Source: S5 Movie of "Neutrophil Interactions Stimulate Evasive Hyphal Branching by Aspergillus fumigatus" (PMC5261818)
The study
The authors grow hyphae of the fungus Aspergillus fumigatus in microfluidic channels and film them at single-hypha resolution, to study how hyphae respond to human neutrophils, to chemical treatments and to physical obstacles.

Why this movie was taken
It belongs to the obstacle experiments, in which hyphae meet several obstacles in series. The caption mentions no neutrophils. A single channel at the left forks three times, giving 2, 4 and then 8 channels at the right. At each fork is a rounded chamber holding a crescent-shaped obstacle ("tip-trap"), designed to impede a growing tip mechanically. Grey is the transmitted-light image of the device; green is taken to be cytosolic EGFP in the fungus (strain 293), as in the paper's other movies. Time-lapse imaging was at 37°C with a 10x lens. The printed clock runs from 0 to 465 min over 94 frames, so about 5 min per frame. Scale bar 100 µm.

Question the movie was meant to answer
How do the hyphae behave at each obstacle, and do their growth speed and diameter differ between successive sections of the device?

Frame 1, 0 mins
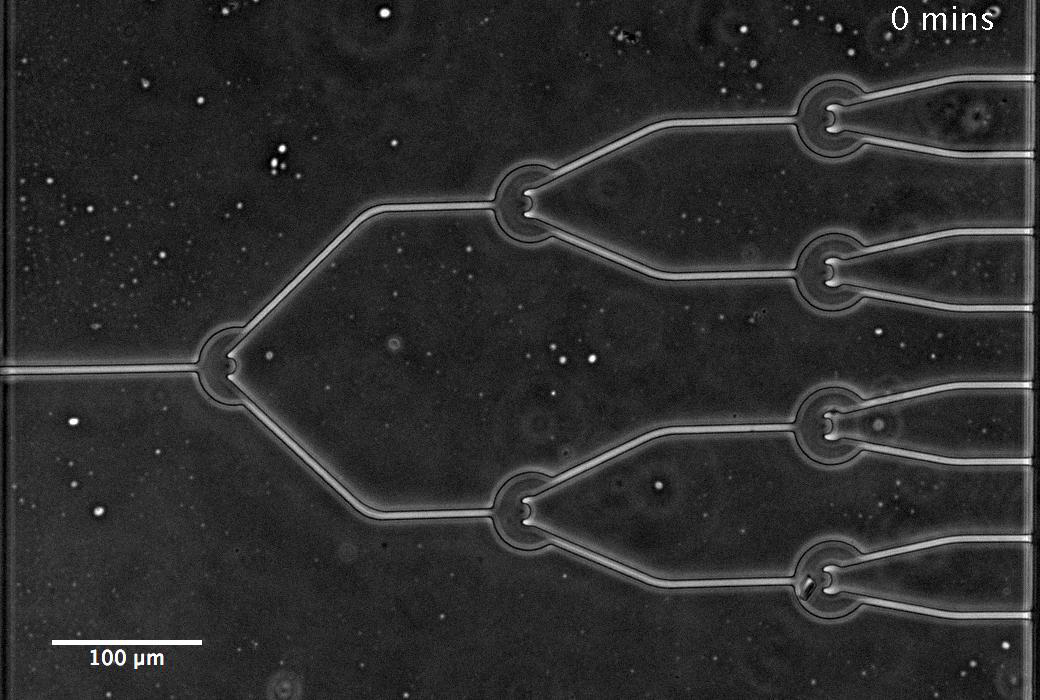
The organism here is *Aspergillus fumigatus*, a mould whose hyphae extend only at their tips. In filamentous fungi generally, microtubules and actin deliver secretory vesicles to a cluster at the apex, the Spitzenkörper. The vesicles release wall material and the enzymes that build it, while turgor pushes the still-soft apex outward and the wall behind it stiffens. Septa with pores divide the hypha yet let cytoplasm flow toward the tip, and new tips can arise as side branches. This lets a mould thread through soil or lung tissue, where it constantly meets obstructions.

The device turns that problem into a series of tests. A hypha entering the single channel, only about 5–6 µm wide and so close to its own calibre, must pass three chambers in which a crescent faces the oncoming tip. A trapped tip might stall, bend around the crescent, or be replaced by a branch, and each option could cost speed or change diameter in the next section.

No hypha has entered yet: every channel and chamber lacks a recognisable filament, and no cytosolic EGFP is evident. The fungus is probably still outside the field, beyond the single-channel end, so this frame is the empty baseline for timing its arrival and advance.

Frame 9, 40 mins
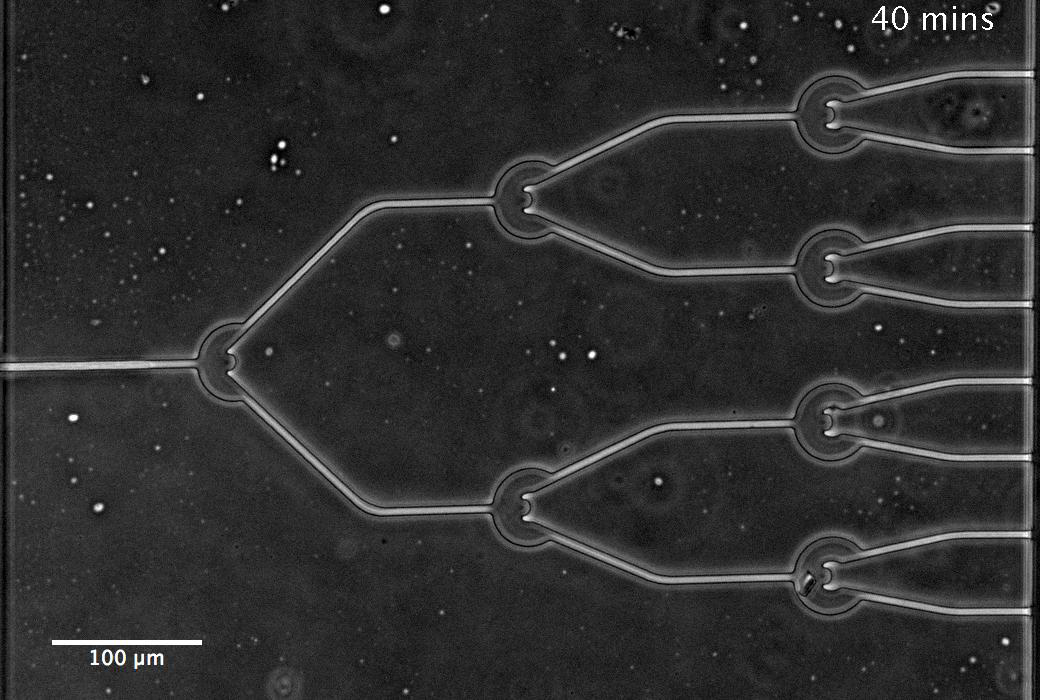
A hypha has now entered the single channel and is extending toward the first chamber. Its leading end is already discernible just inside the channel by about 5–10 min, and by 15 min it is some 40 µm in. By 40 min it lies roughly 100 µm into the field, about 30 µm short of the chamber. That is about 2.4–2.5 µm/min, and it gives a provisional unobstructed speed against which later sections can be compared.

Behind the tip the hypha nearly fills the channel, so its diameter here may be set partly by the walls. No EGFP signal is discernible, so the contrast comes from transmitted light. The steady advance fits continuous vesicle supply and turgor-driven apical growth, although neither is seen directly. No side branch is visible, and nothing has entered the chambers or later channels, so the mechanical test has yet to begin.

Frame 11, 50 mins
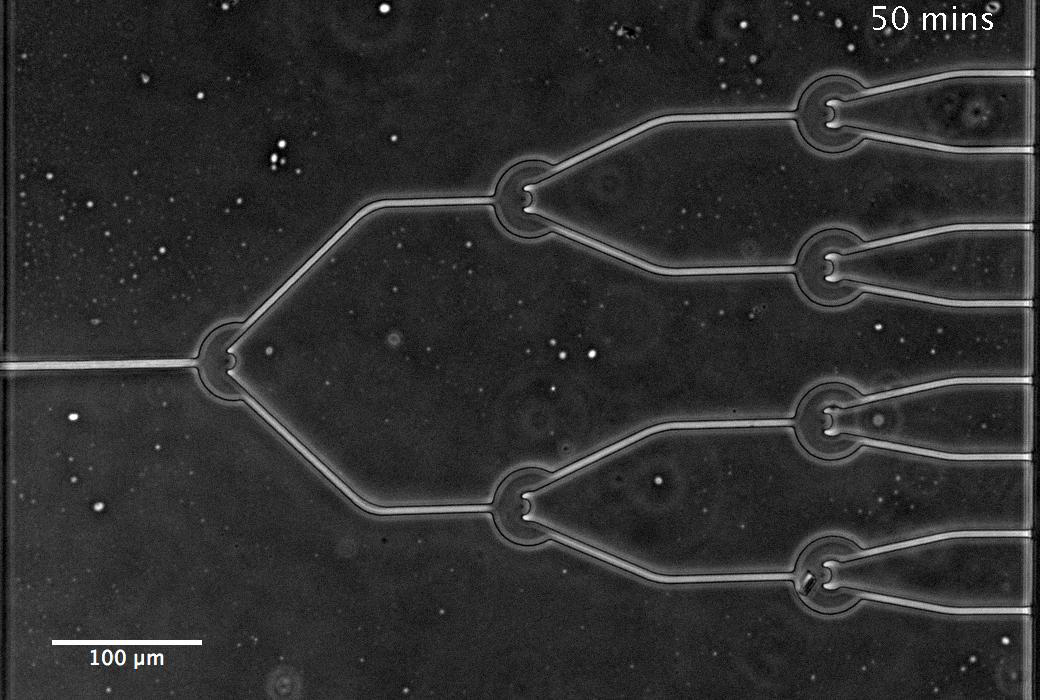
The hypha has grown through the rest of the first channel, and its tip is now at or very near the mouth of the first chamber. The refractile cell body that ended about 30 µm short of the chamber at 40 min can now be followed almost to the opening. That is about 3 µm/min, at the upper end of the earlier estimate and within its error, so there is no sign of slowing before the obstacle.

This leaves the apex about to lose the support of the side walls. Until now they have probably kept it on a straight course. In the open chamber, its direction should depend more on where its own polarity machinery delivers vesicles, until it meets the crescent.

No filament can be made out inside the chamber, and there is no visible branch or EGFP signal. The later chambers remain empty, so contact with the first trap has not yet been shown.

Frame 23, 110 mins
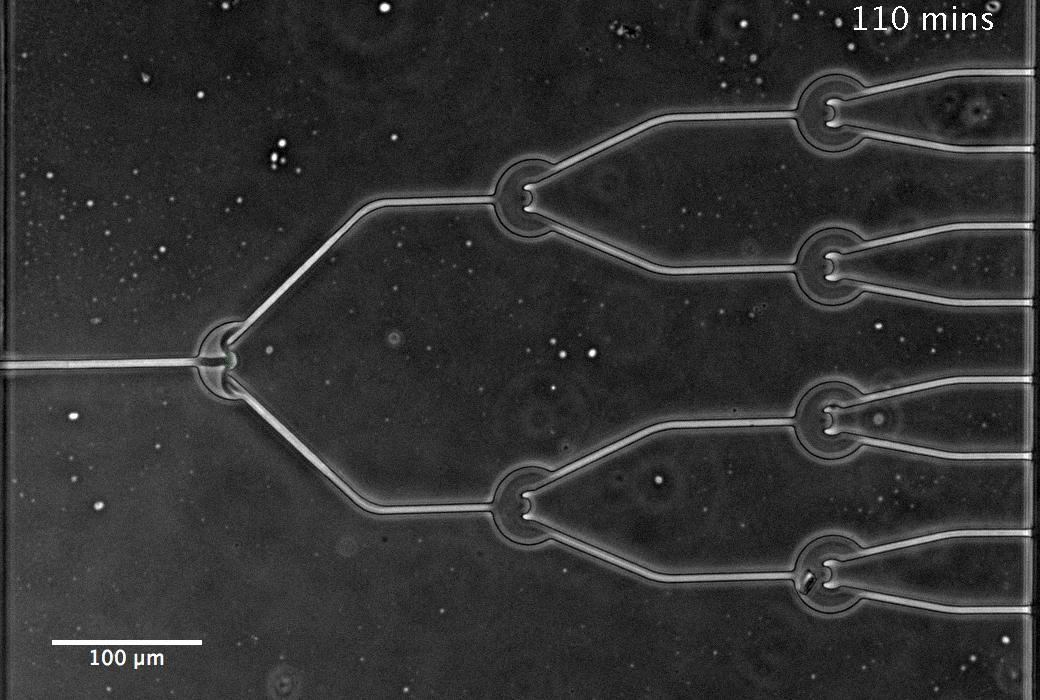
The first trap has stopped the leading tip, and the hypha has answered by branching around the crescent on both sides. By 60 min the hypha has crossed the open chamber straight into the crescent, so its own polarity held its course without side walls. The apex goes no further. About 10 min later outgrowths appear at both horns of the crescent, one toward the upper exit and a two-pronged one toward the lower exit, so more than two new apices may have formed. By about 90 min growth occupies the start of each daughter channel, and by 110 min both fronts are roughly 75–85 µm along, advancing at about 2.7–3 µm/min. That is no slower than the parent's 2.4 µm/min.

Weak EGFP signal is discernible in the crescent's cup from about 70 min, so cytoplasm remains in the trapped apex. In *Neurospora*, a near head-on collision makes the Spitzenkörper disappear and the apex split into two daughters that follow the obstacle (PMC6613077); something similar probably happens here, while turgor and cytoplasm from the parent supply the new tips. Whether this apex split or branches arose just behind it is unresolved.

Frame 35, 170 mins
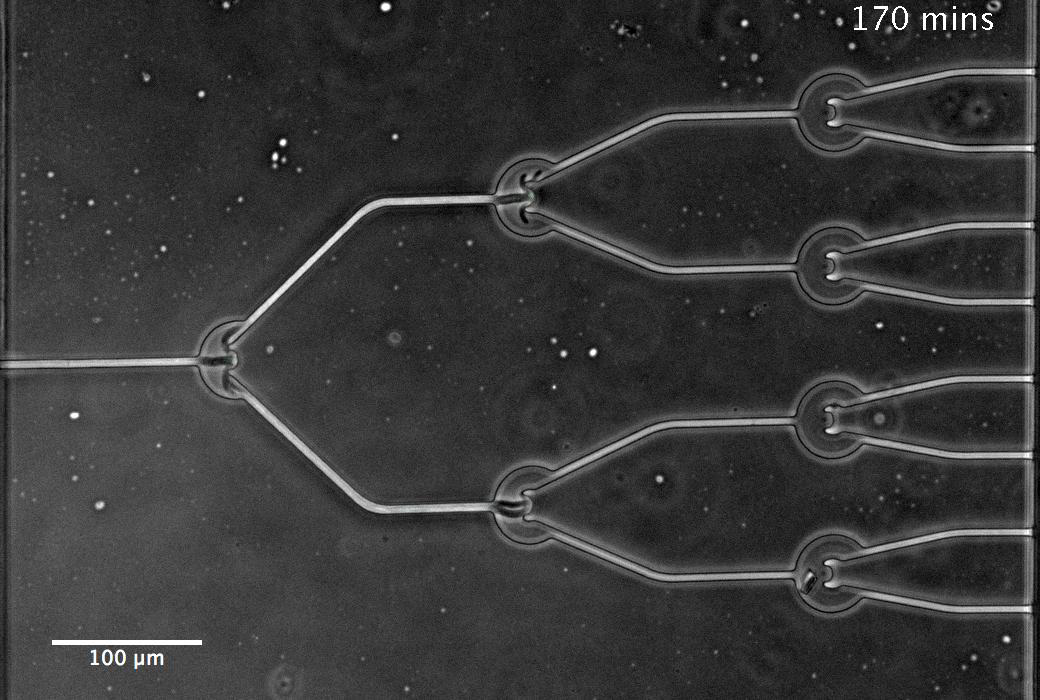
Both daughter channels have carried growth to the second traps, and the upper hypha is already repeating the two-sided response seen at the first. The tips round the channel bends by about 130 min without a stall, probably steered by the walls. The upper tip enters its chamber by 150 min and the lower by 155 min. Each covers roughly 200 µm at about 2.7–3.1 µm/min, so the first trap imposes no speed penalty and both tips seem well supplied.

Each tip again crosses open space into the crescent within about 5 min. Some 10–15 min after contact the upper hypha has outgrowths on both sides, with two prongs toward its upper exit. In the lower chamber a second strand enters beside the first by 160 min and also reaches the crescent by 165 min. A second front trailed the leader by roughly 15 µm within that channel, so this is probably the other prong from the first trap rather than a new branch. No outgrowth yet rounds the lower crescent. Quick repetition suggests a local response to blocked extension, although a pre-set branching schedule is not excluded. The apex in the first trap remains halted. Channel walls still limit what diameter can reveal.

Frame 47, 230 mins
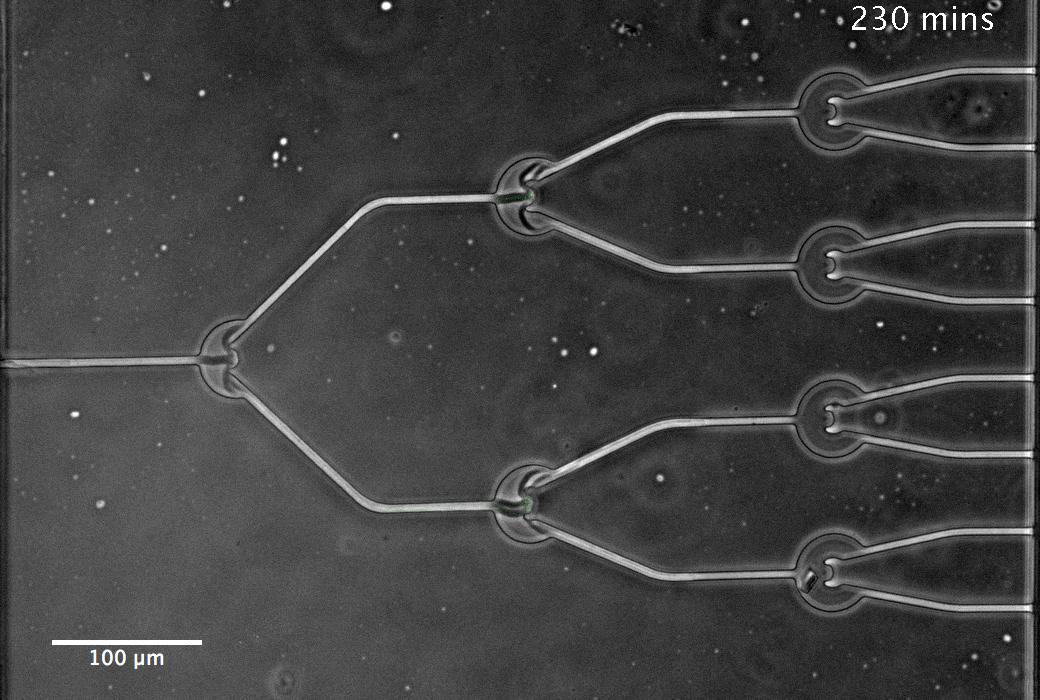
Both second traps have now diverted growth into their exits, so four channels carry advancing fronts. The lower hypha, which had only just reached its crescent, shows outgrowths on both sides by about 175–180 min, 15 min after contact; the upper hypha's earlier pair lengthen into their channels. By 230 min the leading fronts lie at or beyond the bends, roughly 100–125 µm along, and none has entered a third chamber. They advance at about 2.1–2.5 µm/min, slower than the 2.7–3.1 µm/min of the two fronts before them, so extension has probably dropped by about a fifth after the second fork.

The apices in the crescents remain halted while EGFP becomes clearer in the second traps. Their cytoplasm is therefore still present, although growth has probably been redirected to the new apices. That both hyphae branch soon after contact, despite arriving at different times, strengthens the local-trigger interpretation.

Near the entrance, an oblique line appears across the parent hypha from about 210 min, and a faint edge begins to extend along one wall. A second, thinner hypha squeezing alongside is the likelier reading. The parent's fading refractility is not evidence of vacuolation, because debris beside it loses contrast too.

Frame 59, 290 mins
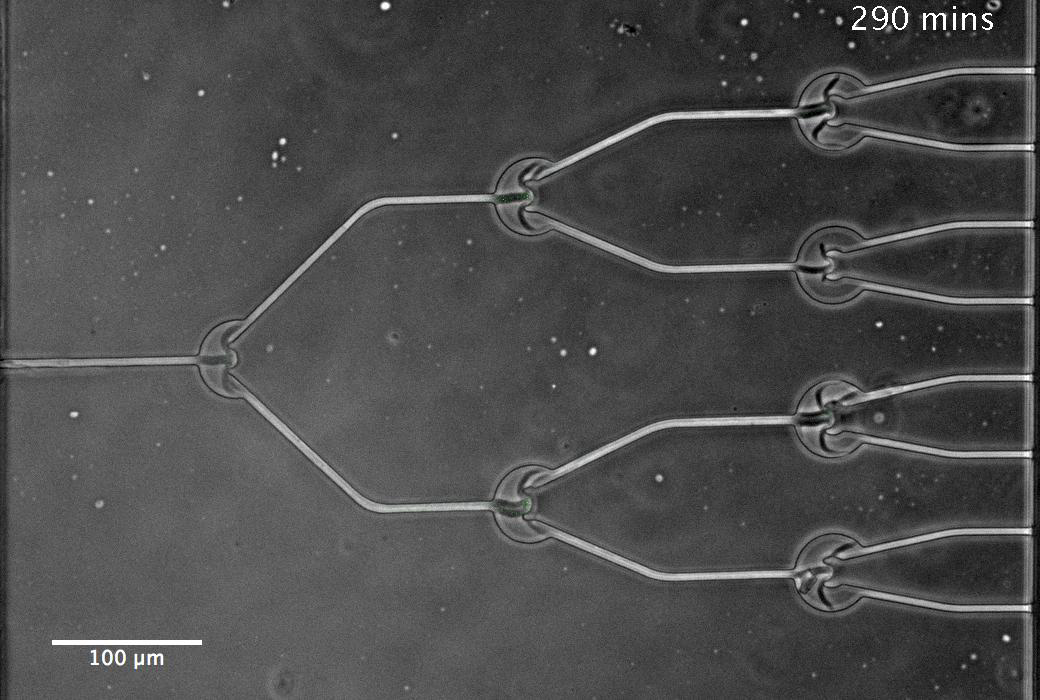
The four leading tips have all met third-generation traps, and each hypha is again redirecting growth sideways after its straight advance is blocked. The uppermost tip reaches its chamber mouth by 250 min; it and the upper hypha of the lower pair lie against their crescents by 260 min, with the other two there by about 270 min. The leaders crossed this section at 2.1–2.5 µm/min, a modest slowing from the 2.7–3.1 µm/min of the section before.

Outgrowths appear about 10–20 min after contact, latest in the second hypha from the top, which at 290 min has one short outgrowth and a stub opposite. This staggered timing again favours a contact-triggered shift of polarity, although apex splitting remains possible. Second strands also enter beside the leader, at about 265 min in the third chamber from the top and 280 min in the uppermost. A trailing front is resolved in the uppermost channel, so there at least a chamber receives more than one hypha. In the third, growth already extends 20–25 µm into the upper exit, having emerged beyond the crescent's horn as if it had squeezed past.

Meanwhile the faint edge beside the parent hypha creeps inward at only about 0.7 µm/min, as a constrained second hypha might. EGFP persists in the second-generation traps, so those halted apices still hold cytoplasm.

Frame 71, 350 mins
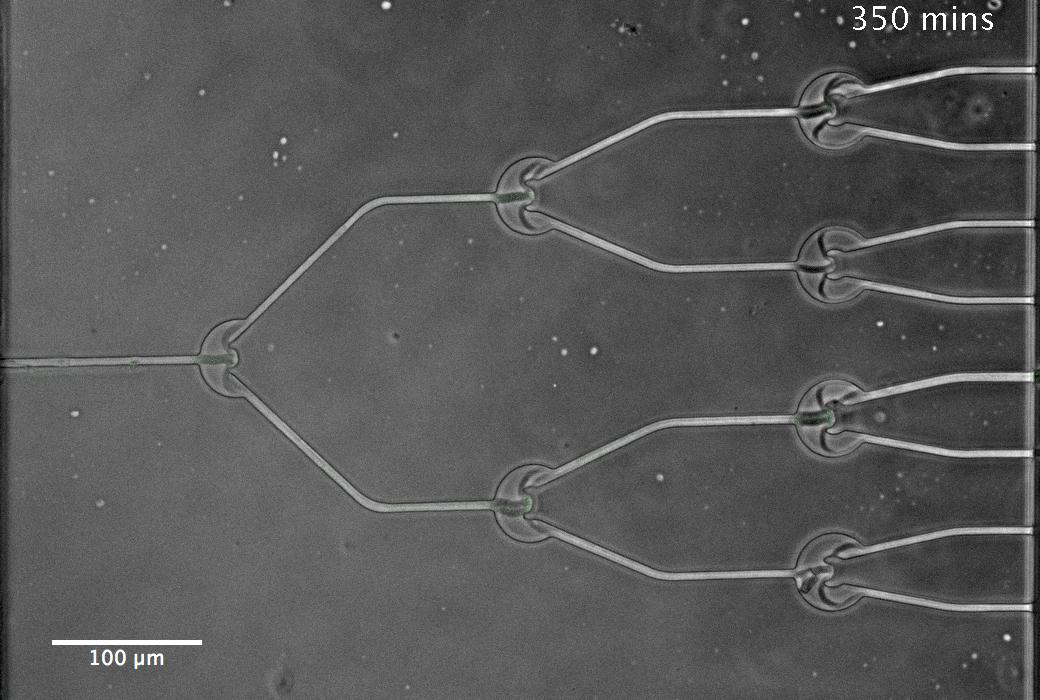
Each of the four hyphae has now committed to two-sided growth around its third trap, completing the same response at every obstacle. The second hypha from the top, the late one at 290 min, has clear outgrowths on both sides by about 295–300 min, so its delay was one of timing rather than failure to branch. All eight final channels now carry growth. Four fronts have reached or are at the outer ends by 350 min, the first at about 320 min, and the other four are about 45–80 µm along. The upper exits of the first and third hyphae each carry two strands side by side. Front speeds range from about 1.7 to 2.9 µm/min, averaging about 2, so sister branches now differ widely and the slowing continues on average.

The trapped apices do not advance. EGFP persists in the second-generation traps and strengthens in a third-generation one, so blocked tips keep cytoplasm while polarity machinery probably works in the branches.

A lens-shaped body appears in the parent channel from about 330 min, near where the creeping edge had arrived, with faint EGFP there by about 350 min. It could be the swollen or bending front of the second hypha. The dimming of the older sections follows a general loss of contrast across that side, so it says little about vacuoles.

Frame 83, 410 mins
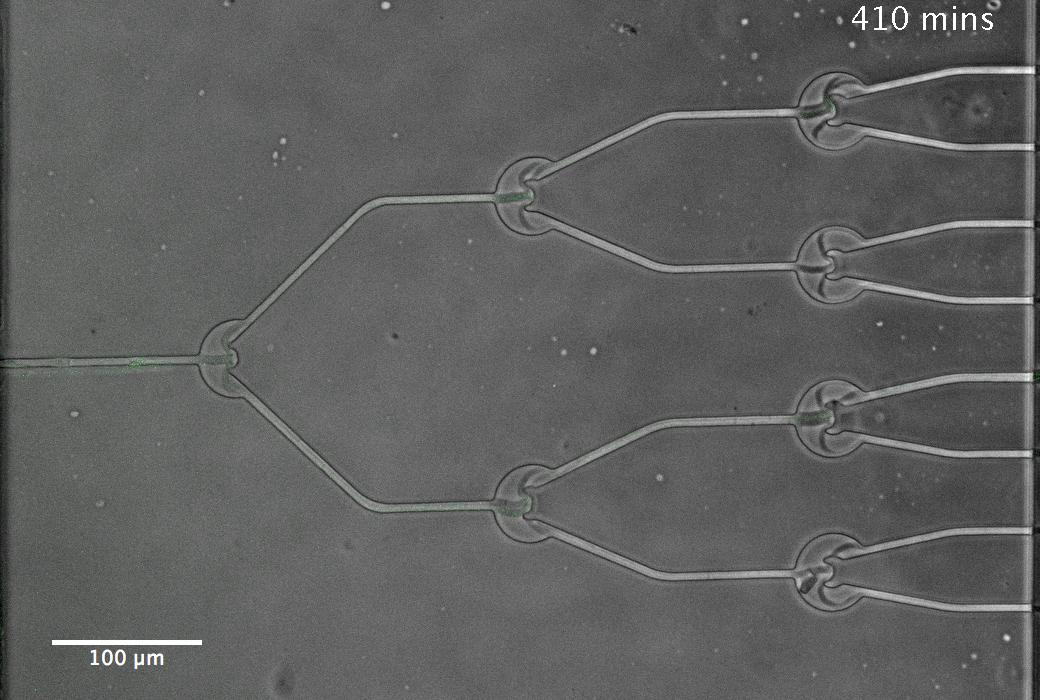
The network has filled the field: the last four fronts reach the outer ends of the final channels between about 365 and 390 min, so all eight channels are now occupied. No new branches appear around the third traps, and the blocked apices stay put. Any further extension is at tips beyond the outlets. A weak EGFP signal outside the upper exit of the third hypha from the top, whose front was the first to arrive, fits hyphae that have grown on through the outlet. The slowest fronts still moved at about 1.7 µm/min to the end of their channels, so growth slowed without stopping.

The clearer change is in the parent channel, where EGFP strengthens steadily at the lens-shaped body and starts to appear elsewhere along the channel from about 380–400 min. Cytosolic EGFP is normally excluded from vacuoles, so this body is more likely cytoplasm-rich: a swelling of the parent, or the second hypha alongside; autofluorescence is also possible. EGFP also persists in the uppermost third trap, indicating retained cytoplasm, although rising background near the entrance limits comparison of intensities there.

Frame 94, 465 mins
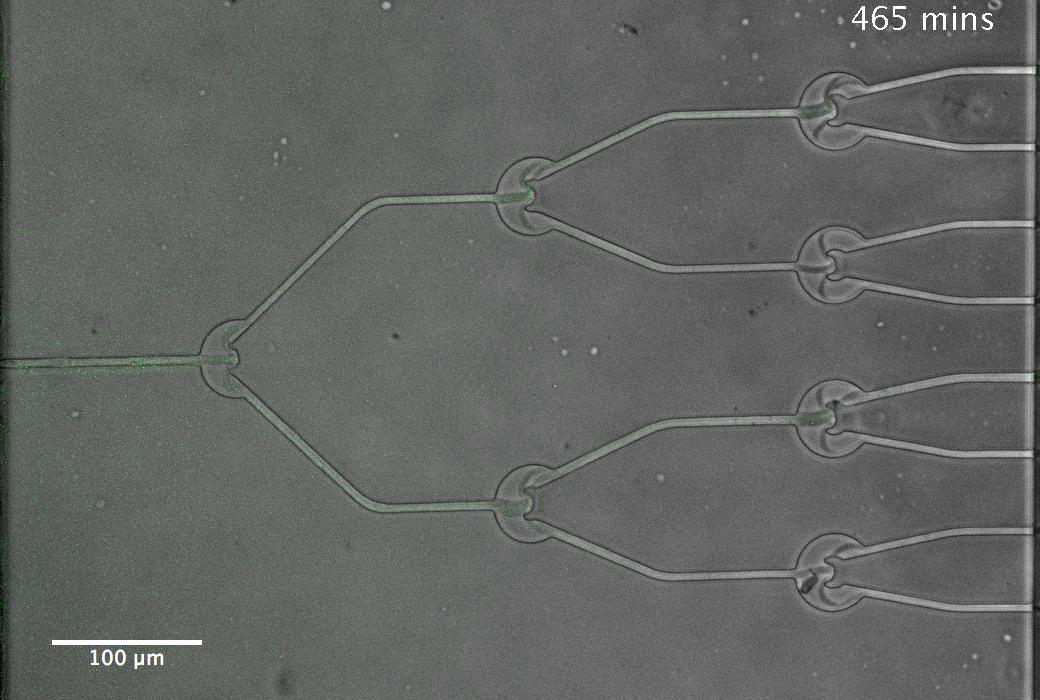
The network holds its final form: no halted apex restarts, and no further branch appears around any trap. All eight final channels are occupied to their outer ends, so growth beyond the field is likely but unseen.

The older hyphae do change. EGFP, concentrated at one spot in the parent channel at 410 min, is now discernible along much of it and faintly in the two daughter sections and first trap. The oldest part therefore probably still holds cytoplasm. Recovering or accumulating EGFP, or the second hypha squeezing alongside, could explain the gain, but background also rises most on this side, so part of it may not be fungal.

Overall, all seven crescents stopped the arriving tip, and each hypha regrew around both sides within 10–20 min. Leading-front speed was about 2.4 µm/min in the parent, 2.7–3.1 in the two daughters, 2.1–2.5 in the next four and about 2 on average (1.7–2.9) in the last eight, so it declined modestly after the second and third forks. Unconfined diameter is less certain: arriving hyphae look about 4.5 µm wide in the first chamber and 3.3–4.3 µm in the third, but blur limits this.

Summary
*Aspergillus fumigatus* hyphae grow only at their tips, where vesicles supply new wall and turgor pushes the apex outward. Here one hypha enters by about 5–10 min and reaches the first chamber near 50 min. It crosses to the crescent by 60 min and halts. Outgrowths appear on both sides by 70 min, and by 110 min they extend 75–85 µm along both daughter channels.

Both repeat this at the second traps, which they enter at 150–155 min, giving four leading fronts by 230 min. These meet the third traps at about 260–270 min, all show two-sided growth by about 300 min, and their branches reach the ends of the eight final channels between about 320 and 390 min. Some exits take two strands: a trailing front follows the leader in at least one daughter channel and one later channel. No halted apex visibly restarts. EGFP shows that several trapped apices still hold cytoplasm. Beside the parent, a faint edge, probably a second hypha, creeps inward from about 225 min at 0.7 µm/min. Blocked growth was probably redirected by assembling polarity machinery at new sites, but no polarity marker was imaged.

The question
Behaviour at the obstacles is clear: at all seven crescents the arriving tip stops and growth resumes around both sides within 10–20 min (110, 230 and 350 min frames). Whether the apex splits or branches form just behind it is unresolved.

Speed does differ between sections. Leading fronts advance at about 2.4 µm/min in the single channel, 2.7–3.1 in the two daughters, 2.1–2.5 in the next four and 1.7–2.9 (mean about 2) in the last eight. The first trap costs nothing, but a modest slowing follows the second and third. This is one colony, so age and position are confounded with branching order. Diameter is only hinted at: arriving hyphae look about 4.5 µm wide in the first open chamber, 3.7–4.7 in the second and 3.3–4.3 in the third, which suggests thinning but lies close to the blur; within channels the walls may set calibre.

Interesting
First, branching follows contact by a similar delay even when sister hyphae arrive at different times. In the companion S4 movie, two hyphae followed cross three obstacle-free chambers unbranched and then branch at the crescent within about 5 min of reaching it. Together these favour a local trigger; I am fairly confident. In *Neurospora*, near head-on collisions dissolve the Spitzenkörper and split the apex (PMC6613077). Labelled Spitzenkörper or polarity proteins would show whether that happens here.

Second, individual fronts slow only modestly as their number rises from one to eight, so total extension still climbs steeply, more so if trailing strands count. Supply may therefore be largely local: in *A. niger*, apical compartments severed from those behind often keep extending at an unchanged rate (PMC5519613). The mild slowing could reflect shared resources, thinner hyphae or two strands competing in one channel, although the fastest final exit carried a pair. Confidence is moderate for the pattern and low for the cause. Severing the parent hypha by laser while tracking tips would test dependence on older compartments.

Third, a lens-shaped body forms in the parent channel from about 330 min and becomes its strongest EGFP site. It lies near where the creeping edge had arrived, so a second hypha squeezing alongside is likelier than vacuolation; the parent's dimming is shared by nearby debris and is optical. Confidence is moderate for the second hypha and low for what the body is. Membrane and vacuole dyes at high magnification, with an unlabelled strain as autofluorescence control, would discriminate.

